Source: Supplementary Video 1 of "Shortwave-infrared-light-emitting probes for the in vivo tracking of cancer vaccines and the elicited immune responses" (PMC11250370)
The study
The authors build a cancer vaccine on polymer-coated, erbium-based nanoparticles (pErNP) that emit at 1,500–1,700 nm, carrying the antigen ovalbumin (OVA) and the adjuvant CpG B. They inject it under the skin of mice and image the vaccine, and immune cells, through intact skin.

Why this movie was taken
It is part of the whole-body, wide-field tracking of the vaccine after subcutaneous injection at the tail base of C57BL/6 mice bearing OVA-expressing E.G7 tumours. Single panel, one channel: black to blue to white shows increasing infrared signal, which reports the nanoparticle carrier, not a cell or tissue stain. The comparable still images used 975 nm excitation, 1,500–1,700 nm detection and 20 or 50 ms exposures; the settings for this movie are not stated. The time after injection, frame interval and scale are not given, and no clock, scale bar or label is visible in the supplied frames.

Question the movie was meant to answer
Where in the body is the vaccine signal found after injection, and does its distribution change during the recording?

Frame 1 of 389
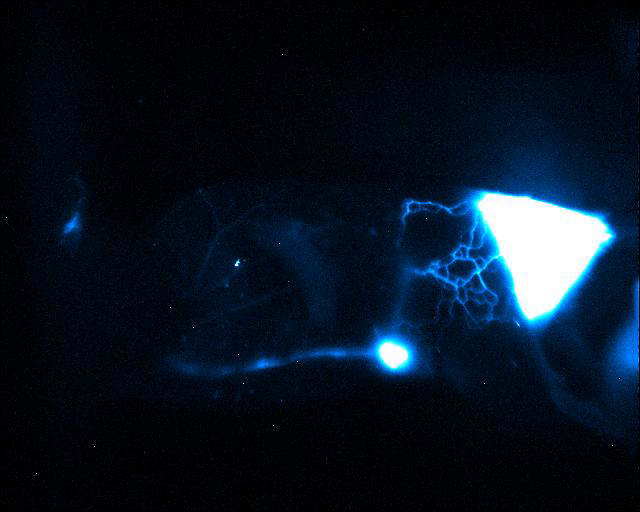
The vaccine has already left its injection site and entered the lymphatic drainage of the flank. Subcutaneous particles small enough to move through the interstitium normally enter blind-ended lymphatic capillaries through flap-like junctions between endothelial cells. Collecting vessels with valves and contractile muscle then carry them to a lymph node, where macrophages and dendritic cells can capture them and antigen can reach T cells.

Here the pErNP signal saturates over what is probably the tail-base depot, so most carrier seems still to be there, though its amount and true outline cannot be read. A branching, looping mesh leaves its headward side, as expected of superficial lymphatics. Fainter tracts lead toward a compact, intense focus on the flank, probably the inguinal node. From it a single vessel-like tract runs headward and fades, matching the known inguinal-to-axillary route in mice. Faint branched lines and a diffuse band in the trunk could mean some carrier in blood vessels and liver, but scatter or background is possible; the isolated signal at the head end is unassigned.

The recording tests whether this distribution shifts. One frame cannot show flow, and carrier signal does not prove that OVA or CpG remains attached, or that immune cells have responded.

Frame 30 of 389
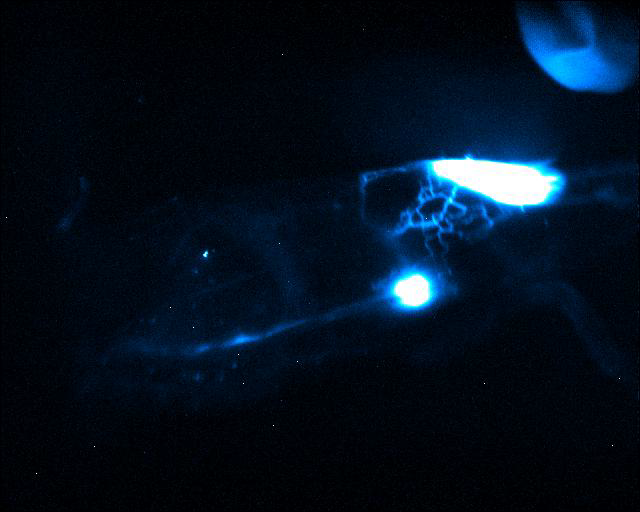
The mouse is most likely being rolled about its long axis, so this interval shows the same vaccine distribution from a new angle rather than carrier draining away. The anatomy barely changes at first. The depot then narrows progressively toward the back's edge while the flank focus swings inward from the belly edge and the tract bends with it, as expected if the underside turns toward the camera. A large, smooth object entering beside the animal is probably a handler's gloved finger.

The lymphatic mesh keeps recognisable loops as it compresses. The flank focus looks broader and stays linked to the headward tract, strengthening its reading as the inguinal node. Its saturated growth need not mean new uptake, since a more face-on node under less tissue would also look larger.

The head-end signal fades as the view changes, which does not show clearance. The trunk band also dims slightly overall, but it flares and shifts tailward for about one frame on two occasions 18 frames apart, while the node and the head-end signal do not brighten. That is what an internal organ would do if each breath pushed it tailward against the body wall, so the band is probably liver or spleen holding some carrier, and is harder to explain as glare from the depot.

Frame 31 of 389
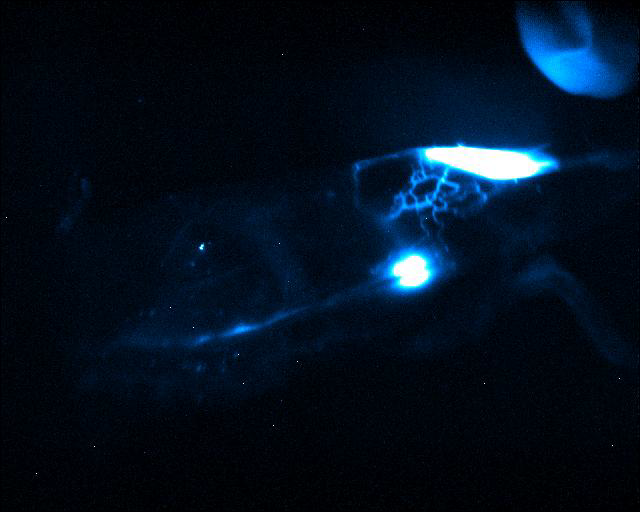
The vaccine carrier stays in the same compartments as the mouse keeps turning: depot, lymphatic mesh, probable inguinal node and headward tract all shift together within a single frame. The hindquarters move about twice as far as the front of the body, so the trunk is probably being twisted slightly as well as rolled. The depot again narrows against the back's edge, while the mesh keeps its loops and the thin, winding vessels running toward the node. Particles draining through lymph could not move all these structures together, so this step shows no redistribution.

The node's saturated core now has a notch on its headward side, and a dark line runs on from it beside the tract. A skin crease shading the node explains this best, because it would cut across the node and the neighbouring skin alike. The hilum, where efferent lymphatics leave a node, could also lie here, but saturation hides the true outline. The clearer hind-limb band probably reflects its new angle, with no evidence of carrier arriving there.

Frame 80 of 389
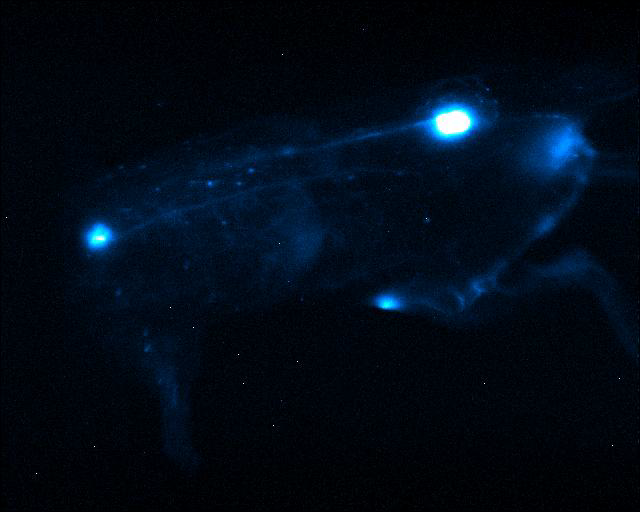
The roll brings the mouse's underside into view, showing that the vaccine carrier has drained towards both flanks. The depot passes behind the body, while a second focus appears on the opposite flank, joined to the tail base by a beaded rim and a small lymphatic mesh. It is probably the other inguinal node, as expected if the tail-base depot drains to both sides. The diffuse glow beside the tail may be depot light scattered through tissue.

The first node stays bright and linked to its headward tract. The dark crease now crosses it fully and then slides off, leaving the core whole, which confirms a fold lying over the node.

A second thin tract now leads to a focus near the forelimbs, possibly an axillary node. That focus keeps brightening as the roll slows, but less overlying tissue could explain this without new uptake. The curved-edged haze behind the chest brightens and bulges tailward for about one frame while the nodes do not brighten, like the earlier flares of the flank band. A breath pushing the liver tailward under the diaphragm fits this better than static background, though stomach or spleen is possible.

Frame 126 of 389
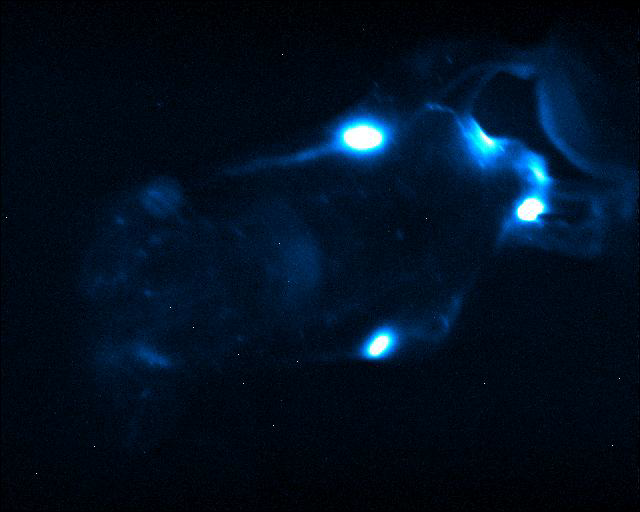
The vaccine carrier now shows bilateral drainage more convincingly, because the trunk turns further belly-up and brings both probable inguinal nodes into view. The second node holds steady as a dim rim spot at first, then brightens to saturation as the body rolls, while the first stays saturated with its headward tract. The exposure of the second node explains this better than new uptake.

The possible axillary focus vanishes abruptly as the forelimb is repositioned, so it was probably covered or turned away; drainage would not empty a node so suddenly. A weaker elongated focus beside the other forelimb could be its counterpart. The striped round patch is probably a forepaw.

Around the tail base, the signal brightens and a saturated spot emerges as the handler moves the hindquarters, probably exposing the depot's edge. The haze behind the chest roughly doubles for a frame or two and falls back, and these flares recur about every 20 frames through the roll. Handling would not keep such a rhythm, so breathing is the likelier cause, moving an organ below the diaphragm, most simply the liver. Rare-earth particles injected into blood are known to collect in liver and spleen (PMC6891904), but the flares show movement and no steady accumulation.

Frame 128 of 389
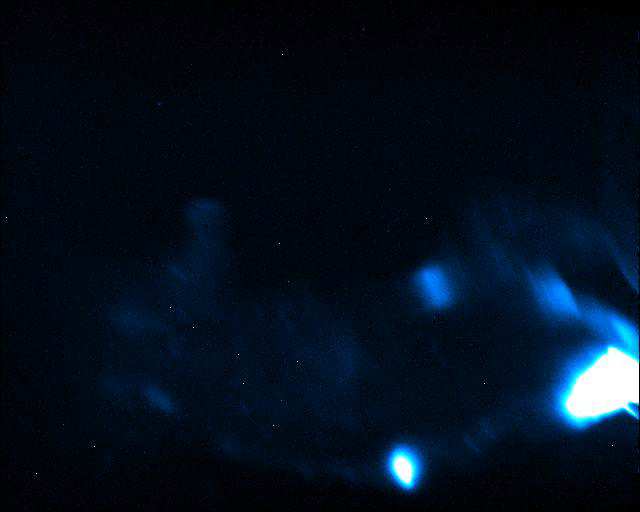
The vaccine depot swings back into view as the handler moves and twists the hindquarters, showing that the tail base still holds a large store of carrier. The small saturated spot beside the tail expands into a broad saturated mass within two frames, which supports its reading as the depot's edge. Fresh release could not produce this so fast.

The first inguinal node loses its saturated core while the second keeps one. Nodes do not empty in two frames, and the first node smears along its path, so motion blur probably explains much of the loss, with tilt, overlying tissue or uneven illumination possibly adding to it. The nodes' relative brightness therefore cannot rank their uptake. The first node's headward tract fades too, while a faint line along the opposite belly edge could be the second node's own route toward the axilla.

The elongated focus near the forelimb moves with the body, so it is probably a real tissue source. The striped patch now sits on a raised stalk, strengthening its identity as a forepaw.

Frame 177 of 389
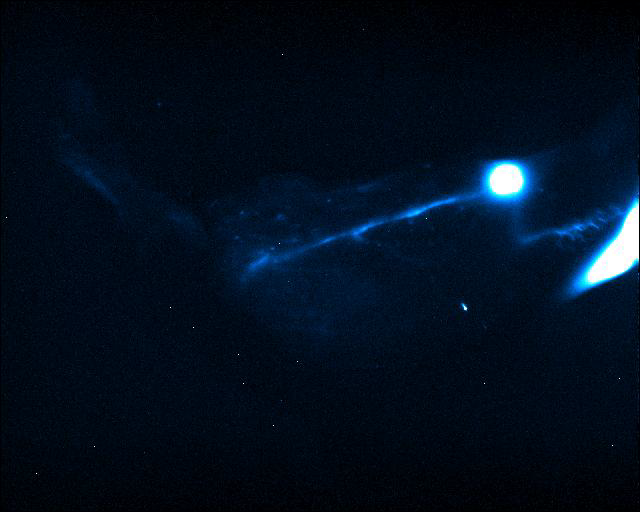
The vaccine's drainage on the second flank now mirrors that of the first, confirming bilateral lymphatic transport more firmly. As the mouse continues rolling, the second probable inguinal node swings from the belly edge onto the open flank and stays saturated throughout. The faint line noted earlier sharpens into a continuous, side-branched tract running headward from it, supporting an inguinal-to-axillary collecting vessel. On its tailward side a kinked vessel joins a looping mesh beside the depot, so both sides of the pathway are visible.

An elongated focus near the tract's headward end brightens, fades, then disappears as the forelimb is moved. It is probably an axillary or brachial node being exposed and then covered. The depot shrinks to a spot, nearly leaves view and reappears broad, while the first node slips behind the body; neither change means clearance.

A sharp isolated speck travels with the back, possibly carrier on skin or fur. The trunk haze is weaker in this view but flares once more for a couple of frames, about 20 frames after the last flare, so it still behaves like an organ moved by breathing.

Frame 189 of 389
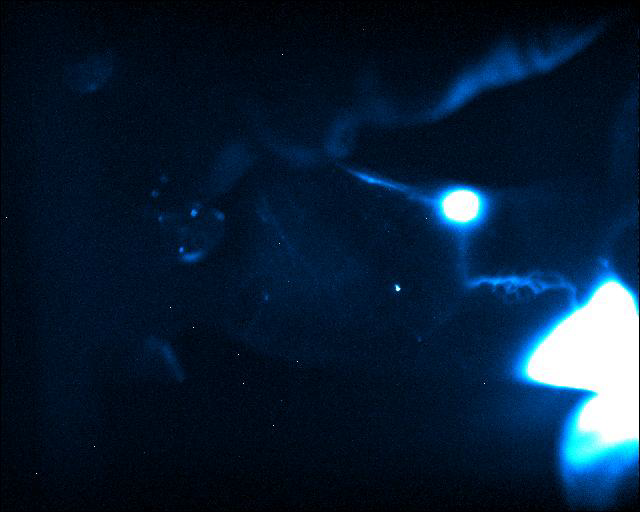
The drainage route on the second flank can now be followed back to its source: the handler's twist exposes more of the depot, and a short hooked vessel joins it to the looping mesh. The mesh then feeds the kinked vessel that reaches the inguinal node. This supports a chain of small superficial lymphatics converging on a collecting vessel, although no movement of carrier along it is seen.

The route holds its shape at first. Node, tract and mesh then vanish in one frame while the depot's saturated area shrinks to a sliver, about 3% of what it was, and a diffuse veil of light spreads over the view. The depot and route reappear over the next few frames. A node cannot empty and refill that fast, so the handler's hand probably passed over the animal. The mouse comes back rolled further, with more of its back showing, so it was turned under that cover. The headward tract returns cut short where a folded band crosses it, which fits covering by a glove lit by scattered emission rather than lost transport.

The depot's larger area and detached lower lobe likewise suggest a new angle and reflected light, not release. A rounded patch rimmed with bright spots and a separate elongated one now lie at the head, probably the ears, with signal of unknown origin.

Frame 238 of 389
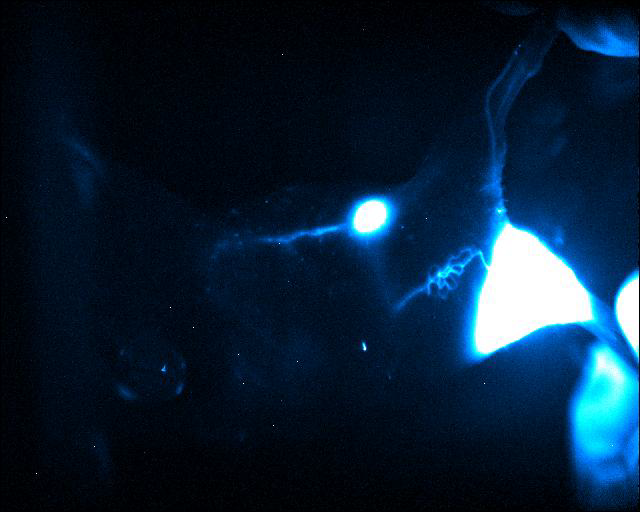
The handler rolls the mouse towards its belly, so its back faces the camera, and then returns it to the second flank, showing one depot feeding drainage on both sides. In the back view, a lymphatic mesh leaves each side of the saturated tail-base depot, supporting a shared source for both inguinal nodes. The second node shrinks to a thin rim at the body edge, then returns saturated with its tract and kinked inlet, so exposure explains the swing.

From there the same pathway persists. The mesh looks crisper as the hindquarters are extended, probably because the skin is stretched and better facing, while the segment between kink and node stays faint, perhaps running deeper. The depot's triangular form may reflect skin tension, though saturation obscures its limits. The double-lined band leaving its belly side is probably an extended hind limb; the lines could be lit edges or superficial vessels.

The spotted patch keeps its place at the side of the head as the body turns, as an ear would. No net redistribution is evident.

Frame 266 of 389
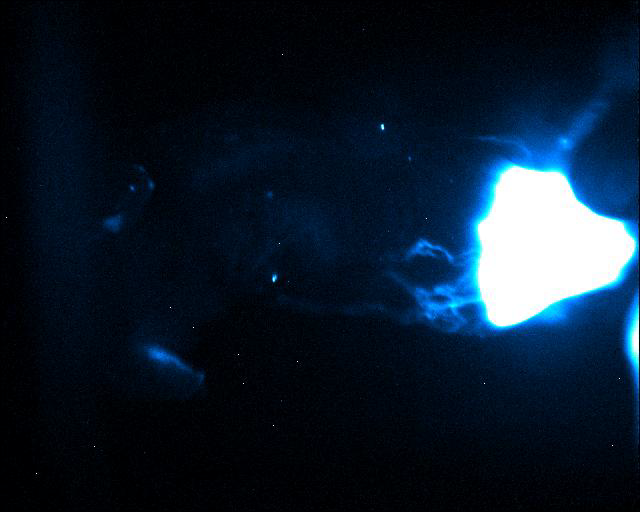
The mouse is rolled from its second flank onto its belly, so the vaccine's shared depot and paired drainage come into view from the back. After an almost static start, the second inguinal node quickly thins to a sliver at the body edge and disappears, with its tract and mesh flattening beside it. As they turn away, the opposite mesh emerges from the depot's other side and opens into an arch and a tangle of loops. These probably feed the first node, still hidden. A faint line running headward from them could be a vessel or merely the lit body edge.

The depot broadens as its dorsal face appears, suggesting that it spans the midline; its later tailward point probably reflects the handler repositioning the hindquarters, not spreading carrier. The elongated patch across the head from the spotted one brightens as it turns toward the camera, so the two now flank the head and the ear interpretation is stronger. Two sharp specks shift with the back, consistent with surface contamination. The weak trunk haze still cannot establish organ uptake.

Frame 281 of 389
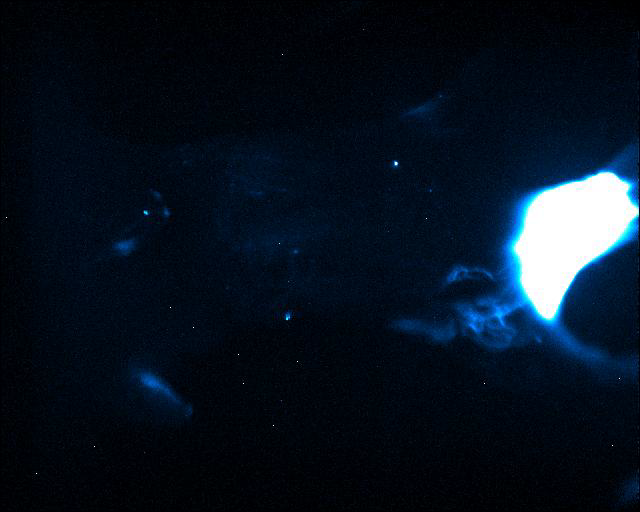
The tail-base depot now supplies visible lymphatic meshes on both flanks at once, because the mouse settles squarely onto its belly. The second flank's mesh soon reappears as thin branching vessels opposite the first flank's arch and loops, strengthening the case for a single store of carrier draining to both sides. The curved bands leaving the depot are probably hind limbs being spread by the handler.

In the last frame, the second mesh and that side of the depot vanish, while the opposite mesh and the specks on the back barely move. The trunk therefore did not roll; a hand or displaced skin probably covers them, and lymph could not clear so fast.

A faint, elongated patch emerges headward of the first mesh, perhaps its outlet vessel or the hidden node's edge, although a lit skin fold is possible. The earlier faint line there has faded, which makes the body edge likelier than a vessel. Carrier shows no demonstrable redistribution.

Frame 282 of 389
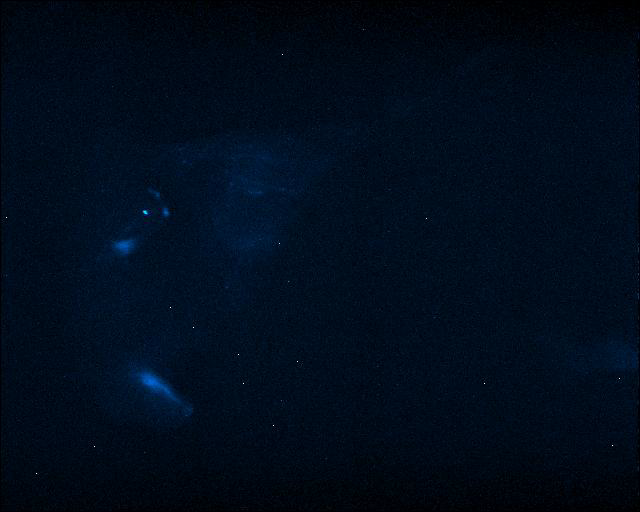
The depot and both drainage meshes are probably hidden by a cover, perhaps placed deliberately, rather than emptied: all vanish in one frame, along with the specks on the back. Lymph flow cannot clear such a store so fast, and the blackout ends along a slanting edge across the trunk. This also makes a hand or other cover, rather than displaced skin, the likelier cause of the partial loss just before it.

The ear signals keep their positions, so the mouse did not turn. A diffuse veil of light is added across the view, probably scattered from the hand near the camera. Above that veil the ears are no brighter than before, so neither a changed exposure nor new carrier is indicated.

The trunk haze keeps the same faint streaks and, above the veil, about the same strength. Its persistence with the depot hidden weakens direct depot glare as its cause, leaving carrier in liver or other front-trunk tissue, light carried through the body, or skin and fur background as possibilities.

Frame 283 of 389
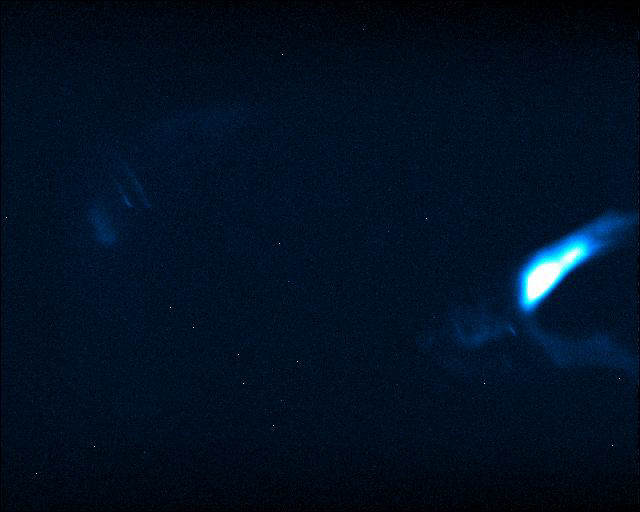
The vaccine depot is probably back in partial view: a saturated source appears at the tail end in a single frame, far too fast for carrier to arrive through lymph. This supports the idea that the store was hidden, not emptied. Its short, tapered shape, fading tailward, could be a strip of the tail base seen edge-on or between covers, so its size says nothing about how much carrier remains.

The faint folded patches just headward of the source sit where the first flank's mesh lay before the blackout, and a dim band tailward of it matches the hind limb there. They are probably those same structures seen through or past the cover, so the drainage is dimmed, not lost. No node can be identified.

The trunk haze and the ears are dimmed too. Paired short streaks near the head are probably the ear spots smeared by motion, so the mouse is being moved under the veil of the hand. The haze's abrupt loss therefore cannot mean organ clearance.

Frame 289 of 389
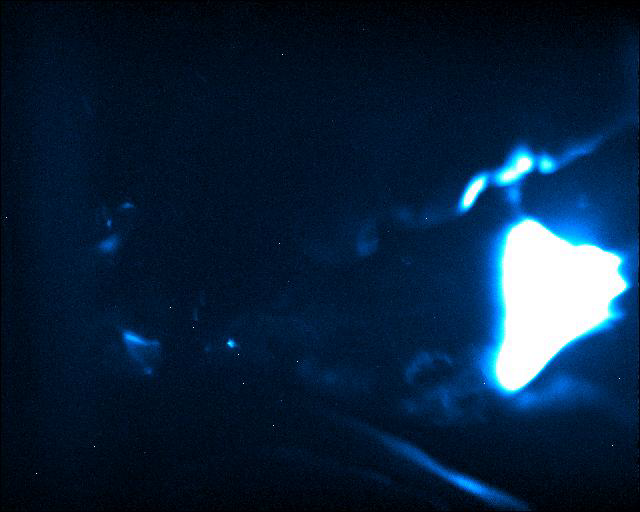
The tail-base depot and its first-flank drainage were still intact after the blackout. Within one frame the depot is broad and saturated again, and the mesh returns with the same arch and tangled loops, in the place of the dim patches seen beside the source. Lymph could not rebuild that network so quickly, so it had been covered.

The mouse is then resettled: ear, back speck, depot and mesh all slide toward the first flank's side, head and hindquarters not quite together, so the body is probably also twisted slightly. The first mesh fades while it moves, under a veil of light that is still present, so shading or loss of focus explains this better than emptying.

On the depot's opposite side a bright line becomes a beaded chain with saturated spots. It continues tailward past the body, and another bright straight band lies clear of the body on the other side. These are probably the edges of the handler's gloves lit by the depot, and the short stalk between chain and depot is probably the hind limb. The chain does not show lymph vessels filling. The ear signals return and shift as the head moves.

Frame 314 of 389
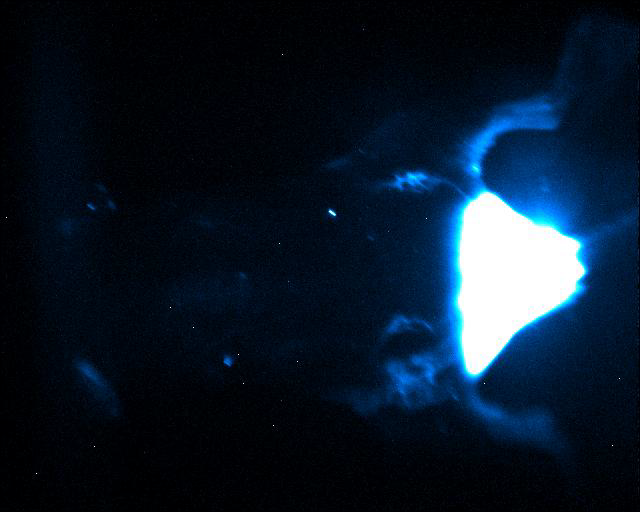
The vaccine carrier still drains from one tail-base depot to both sides. With the handler's fingers withdrawing, the beaded chain moves off as a smooth band and the second flank's true lymphatics appear: a thin hooked vessel leaving the depot and opening into a fine mesh, opposite the first flank's arch and loops. This confirms that the chain was a glove edge lit by the depot.

The hind limbs then straighten sideways, probably pulled by the handler, and bend again. The depot's side corners lengthen toward them and recoil, so elastic skin is carrying the carrier with it; injected material spreading through tissue would not reverse this way. Dim patches headward of both meshes clear during the stretch and fade afterward, consistent with a node edge or outlet vessel tilting into view, though lit skin remains possible.

Finally the whole body slides headward. The trunk haze stays weak, with no demonstrable redistribution of carrier.

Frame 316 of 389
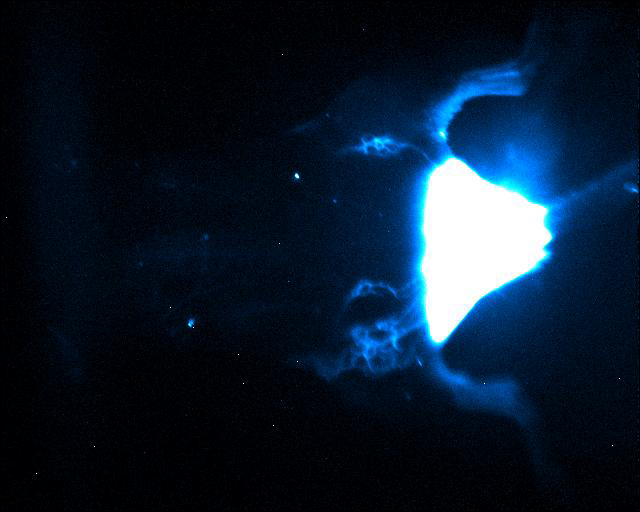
The vaccine's route out of the depot is now clearest on the first flank: several fine strands cross the gap between the depot and the arch-and-loop mesh, and the mesh resolves into closed loops. On the opposite side, the single thin vessel opens into similar small loops. Initial lymphatics in mouse skin are known to form interconnected networks, so carrier probably enters several parallel vessels there. These strands sharpen as the body slows and a dorsal speck changes from a streak to a dot, so reduced motion blur explains them better than new filling.

Depot, meshes and limbs shift together without reshaping, showing passive displacement. The weak trunk haze travels too, favouring a source in or on the mouse over fixed background, though liver uptake remains unproven. The ear signals dim near the edge of view, probably through weaker illumination or tilt. The faint line tailward of the depot is probably the tail; the spot entering beside it is unassigned.

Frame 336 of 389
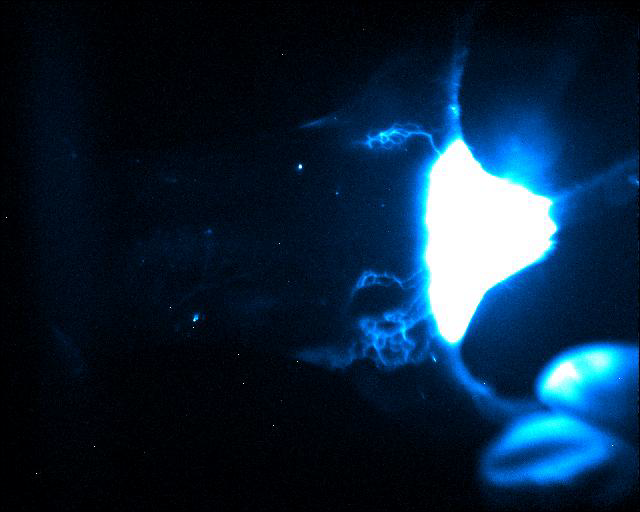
With the mouse lying still, the vaccine shows no visible advance from the depot through either lymphatic mesh, which is a cleaner test than the handled intervals. For most of this stretch the depot, vessels and limbs hold their positions. Slower transport, or steady flow through vessels already filled with carrier, would still go unseen.

Gloved fingers then reach the first-flank hind limb, and both limbs straighten outward. The depot's side corners follow them again, repeating the elastic skin displacement seen earlier. The meshes shift only slightly and sharpen: the second flank's vessel arches clearly from the depot into its loops, while the first flank's loops open, probably as the skin is stretched flatter. The dim patches headward of both meshes become clearer as well. This recurrence with limb stretch favours tissue tilting into view over new filling, but cannot separate node or outlet vessel from lit skin. Just before the end a patch of trunk haze brightens for about one frame as the back specks jolt, resembling the breath-like flares seen belly-up.

The fingers shine most strongly on surfaces near the depot, suggesting reflected emission, though glove contamination is possible.

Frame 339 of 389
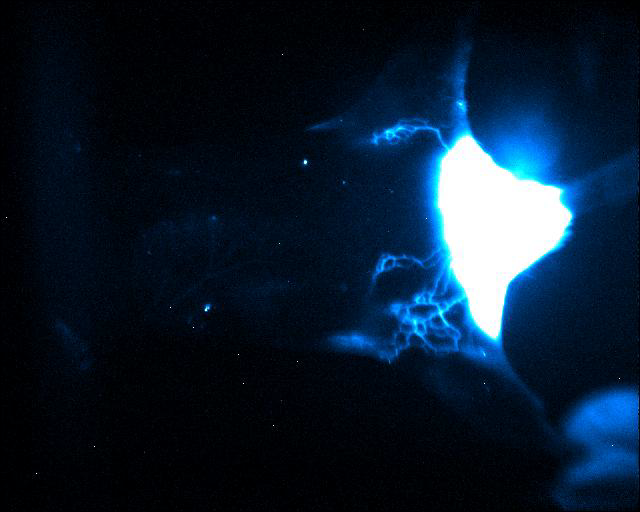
The vaccine-filled vessels on the first flank are being stretched open by a pull on that hind limb, not gaining new carrier. As the gloved fingers draw the limb tailward and outward, the depot's near corner lengthens toward it and the adjoining mesh follows, spreading into crisp, closed loops with clearer strands back to the depot. The back specks and the second flank's mesh shift less, and that mesh keeps its pattern. Displacement graded toward the pulled limb is what elastic skin would produce; draining lymph would not drag depot and vessels together.

The patch headward of the first mesh becomes brighter and more compact, while its counterpart across the body changes little. This fits the flank skin turning the inguinal node's edge or an outlet vessel into view, but a fold catching depot light remains possible.

The fingers dim steadily as they move away from the depot. This favours reflected emission over the glove contamination considered earlier, although their changing angle or focus may contribute.

